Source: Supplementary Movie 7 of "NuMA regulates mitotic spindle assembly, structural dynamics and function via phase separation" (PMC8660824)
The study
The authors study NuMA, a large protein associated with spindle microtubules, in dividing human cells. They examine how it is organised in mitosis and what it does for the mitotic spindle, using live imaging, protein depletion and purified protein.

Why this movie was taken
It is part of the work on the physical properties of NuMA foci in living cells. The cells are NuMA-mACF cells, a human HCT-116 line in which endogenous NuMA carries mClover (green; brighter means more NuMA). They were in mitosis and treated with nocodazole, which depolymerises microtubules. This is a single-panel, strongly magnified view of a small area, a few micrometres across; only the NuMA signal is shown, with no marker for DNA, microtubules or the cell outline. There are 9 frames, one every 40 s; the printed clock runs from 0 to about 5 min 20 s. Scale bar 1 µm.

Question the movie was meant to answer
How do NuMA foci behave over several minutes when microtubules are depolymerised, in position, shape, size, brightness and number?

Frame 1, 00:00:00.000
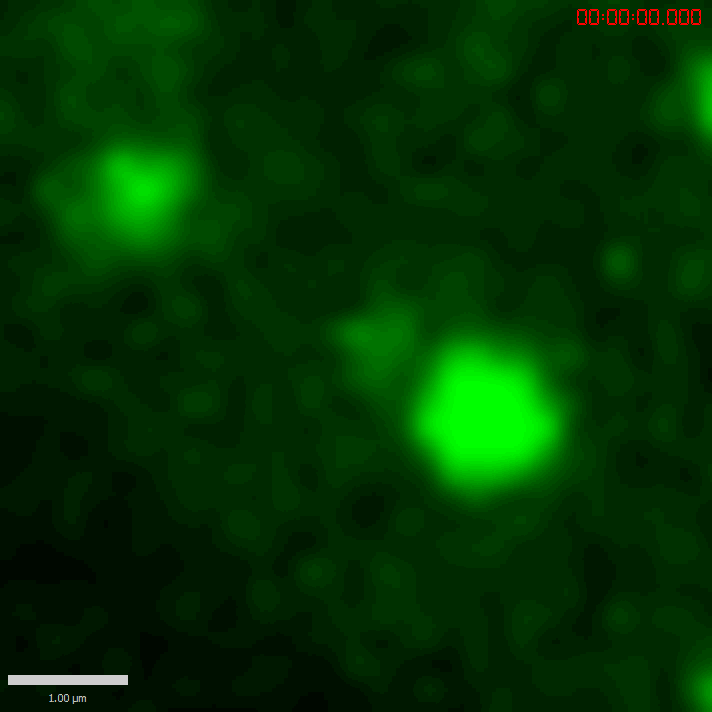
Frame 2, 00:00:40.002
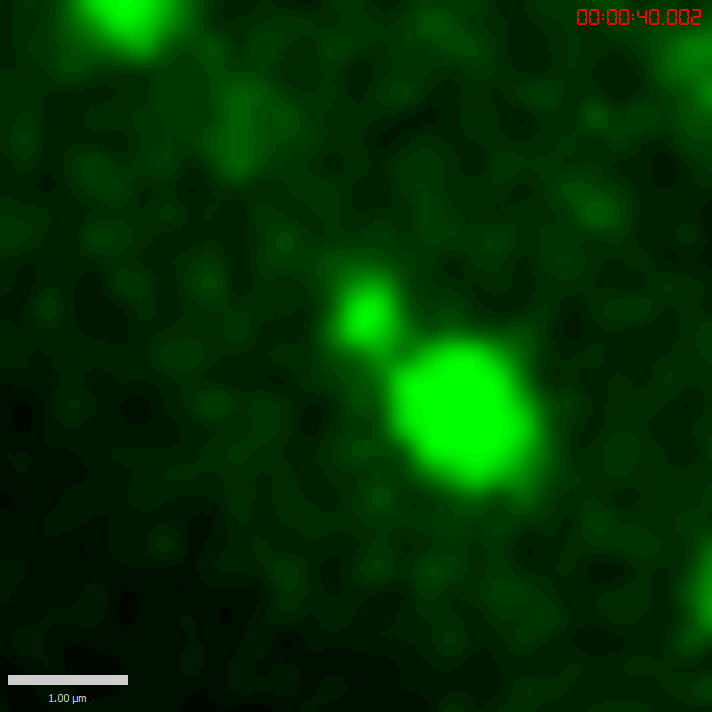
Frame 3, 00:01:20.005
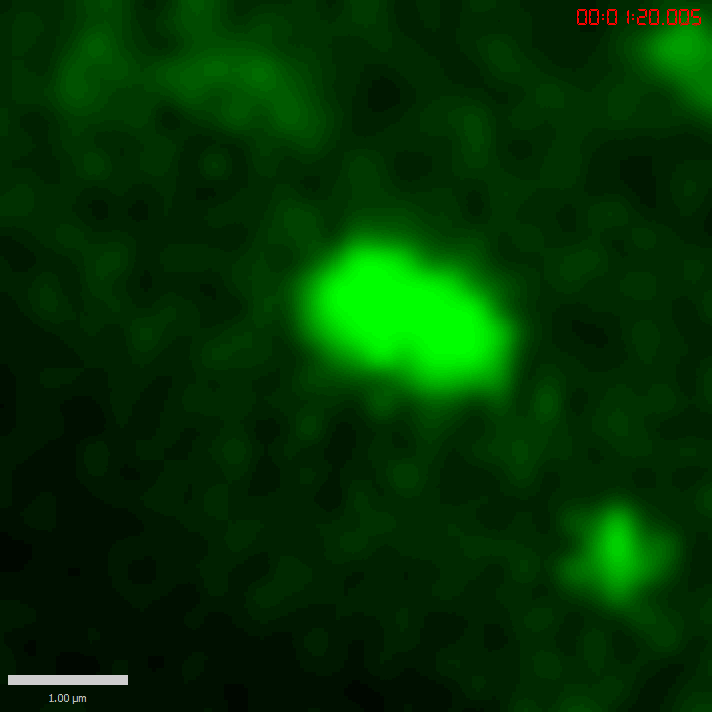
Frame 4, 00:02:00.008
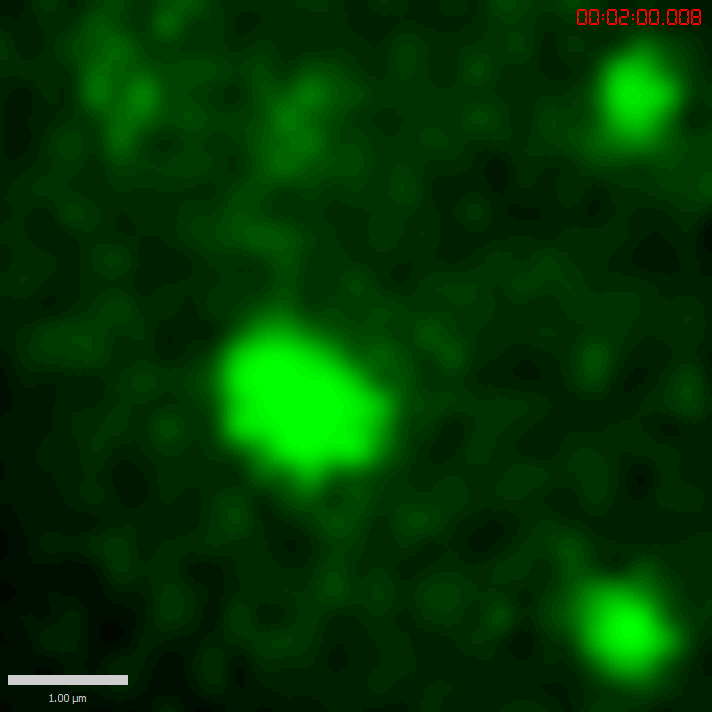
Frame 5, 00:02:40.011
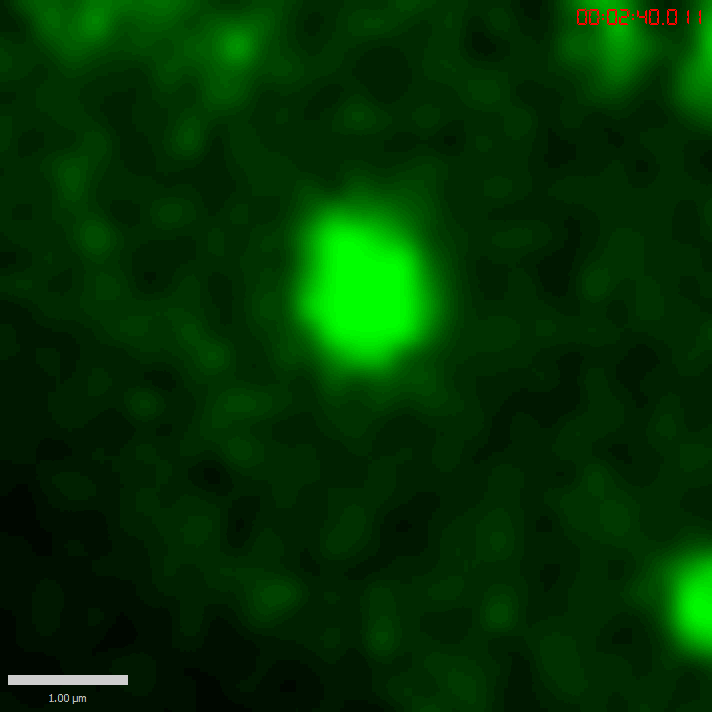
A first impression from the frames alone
A small NuMA satellite lies at nearly the same distance and direction from the large body at the start and at the end. In frame 1 a faint focus lies about 1.1 µm from the large body's centre. In frame 2 a compact bright focus lies about 1.2 µm away on the same side, and by frame 3 the pair looks like one body. In frame 9 a new faint focus becomes distinct about 1.1 µm away, with an offset direction within a few degrees of frame 1. A faint knot about 1.1 µm away may also be present in frame 6, at a different angle. Random encounters need not repeat a vector, so this could be a preferred docking or nucleation site, a tether, or cycles of budding and reabsorption. With two clear appearances, coincidence remains quite possible.

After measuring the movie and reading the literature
NuMA satellite returns to the same side
In one movie a small NuMA spot lies beside a large NuMA body at nearly the same distance and angle at the start and at the end, but this is one matching pair, in the direction where dim NuMA spots are already common, so chance arrival explains it at least as well as a special site.

What could not be tested comes first: with 9 frames at 40 s, one body, no tubulin channel and a clipped core, arrival, budding and a tether cannot be separated.

What is seen is sound. A dim NuMA spot lies 1.2 µm from the large body at 146° in frame 1, and another lies 1.1 µm away at 146° in frame 9, stable to threshold and smoothing. That is one matching pair in one movie. A clear spot lies at this distance in 5 of 9 frames, at most three episodes, all on the band side at 95-146°.

Most of the match is less telling than it sounds. The body radius is 0.6 µm, so a small neighbour that is just resolved must lie near 1.1 µm. Dim foci are concentrated on the band side (20 in 68 µm² against 2 in 189 µm²). For arrivals from a sector 60-110° wide, some pair among three episodes agrees within 3° in 15-27% of cases, and this pair was picked after viewing. In frame 9 a brighter focus lies almost opposite.

Some results go against plain chance. Spots in the band sector are 2.4 to 5.5 times denser beside the body than further out, also after halo subtraction. Counted as three episodes, this gives P from 0.06 to 0.34, so it does not decide. Putting the body's position into other frames finds spots in 16 of 72 cases, spread round the circle. The body also stretches along 140° in frame 8, just before the late satellite, and a trail joins it to the band in frame 6. These leave budding and a tether open. A later paper reports that this nocodazole dose leaves microtubules, and in the one cell of Movie 4 tubulin comes to match NuMA foci; neither shows a filament here.

Recurrence at the same vector was seen in 0 of 1 other testable movies (Movie 8). However, Supplementary Fig. 2c prints one case in HeLa cells in which a satellite merges and then reappears on the same side, with a different vector. Fig. 2d prints the first episode of this movie as fusion and stops at 160 s. The paper thus shows the ingredients, fusion and fission, without measuring positions. What is left as new is a single coincidence of vectors. I commit to chance arrival from the band side at 58%, budding 18%, a link 15%.

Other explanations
1. Fission or budding after fusion, about 18%. For: body stretches along 140° in frame 8 (aspect 1.46) before the 146° satellite of frame 9; Supplementary Fig. 2c lower row shows a merger followed by a satellite leaving on the same side; Movie 8 shows fission; spots are denser next to the body. Against: aspect had relaxed to 1.07 in frame 6, so the fused shape was not kept; clipping prevents mass balance; frames 6-8 spots are at other angles.
2. Link to the band by residual microtubules or other material, about 15%. For: trail joining body and band in frame 6; 100 ng/ml nocodazole reported insufficient and condensates absent above 1.5 µM; SiR-tubulin correlation with NuMA foci in Movie 4 rises from 0.11 (frame 10) to 0.73 (frame 33), shifted control -0.11 to 0.06; angle clustering not seen in the swapped-field null. Against: no tubulin channel in Movie 7; a clear trail in 1 of 9 frames; Movie 4 correlation is weak when foci first appear, and concerns 1 cell.
3. Fixed docking or nucleation site, about 5%. For: matching vector. Against: angles 95-107° in frames 6-7; estimated free rotation about 150° rms over the movie, an estimate that fails if the body is held or carried by bulk motion.
4. Focus change alone, about 4%: peak doubling between frames 1 and 2 would fit; the live-imaging Methods do not state plane or projection.
5. Noise: rejected for frames 1, 2, 6, 9; frame 7 is weaker; frame 8 not rejected.

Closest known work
Nearest: PMC8660824, the source, opened in passages and figures. Same: fusion of this satellite (Fig. 2d) and, in another cell line, merger and reappearance on the same side (Supplementary Fig. 2c). Different: the late satellite of Movie 7 and its matching vector are not mentioned. What is left as new is one unreplicated coincidence of vectors.
PMC12669695, opened in passages: the same bodies 'occasionally fuse'; disputes full microtubule depolymerisation at this dose; no satellite positions in the passages read.
PMC8613291, abstract opening only: chromatin network slows nucleolar coalescence; different body.
PMC5706958 and PMC11812572, abstract openings only: NuMA at microtubule minus ends; bear on the tether rival only.

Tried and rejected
Rayleigh test on six angles (p about 0.005): frames are not independent, so it supports only 'band side'. Background registration gave inconsistent shifts; whole-frame registration is dominated by the body; bulk motion therefore cannot be removed and the rotation estimate is weak. Mass balance rejected because of clipping. Swapped-field null is imperfect: body positions overlap between frames, and no swap is more than 1.9 µm from the real body (0 cases). Random-place null includes places beside unrelated bright foci. The ring profile in frame 8 peaks at 290°, not on the band side. One script failed before reaching Movie 8; redone in a check.

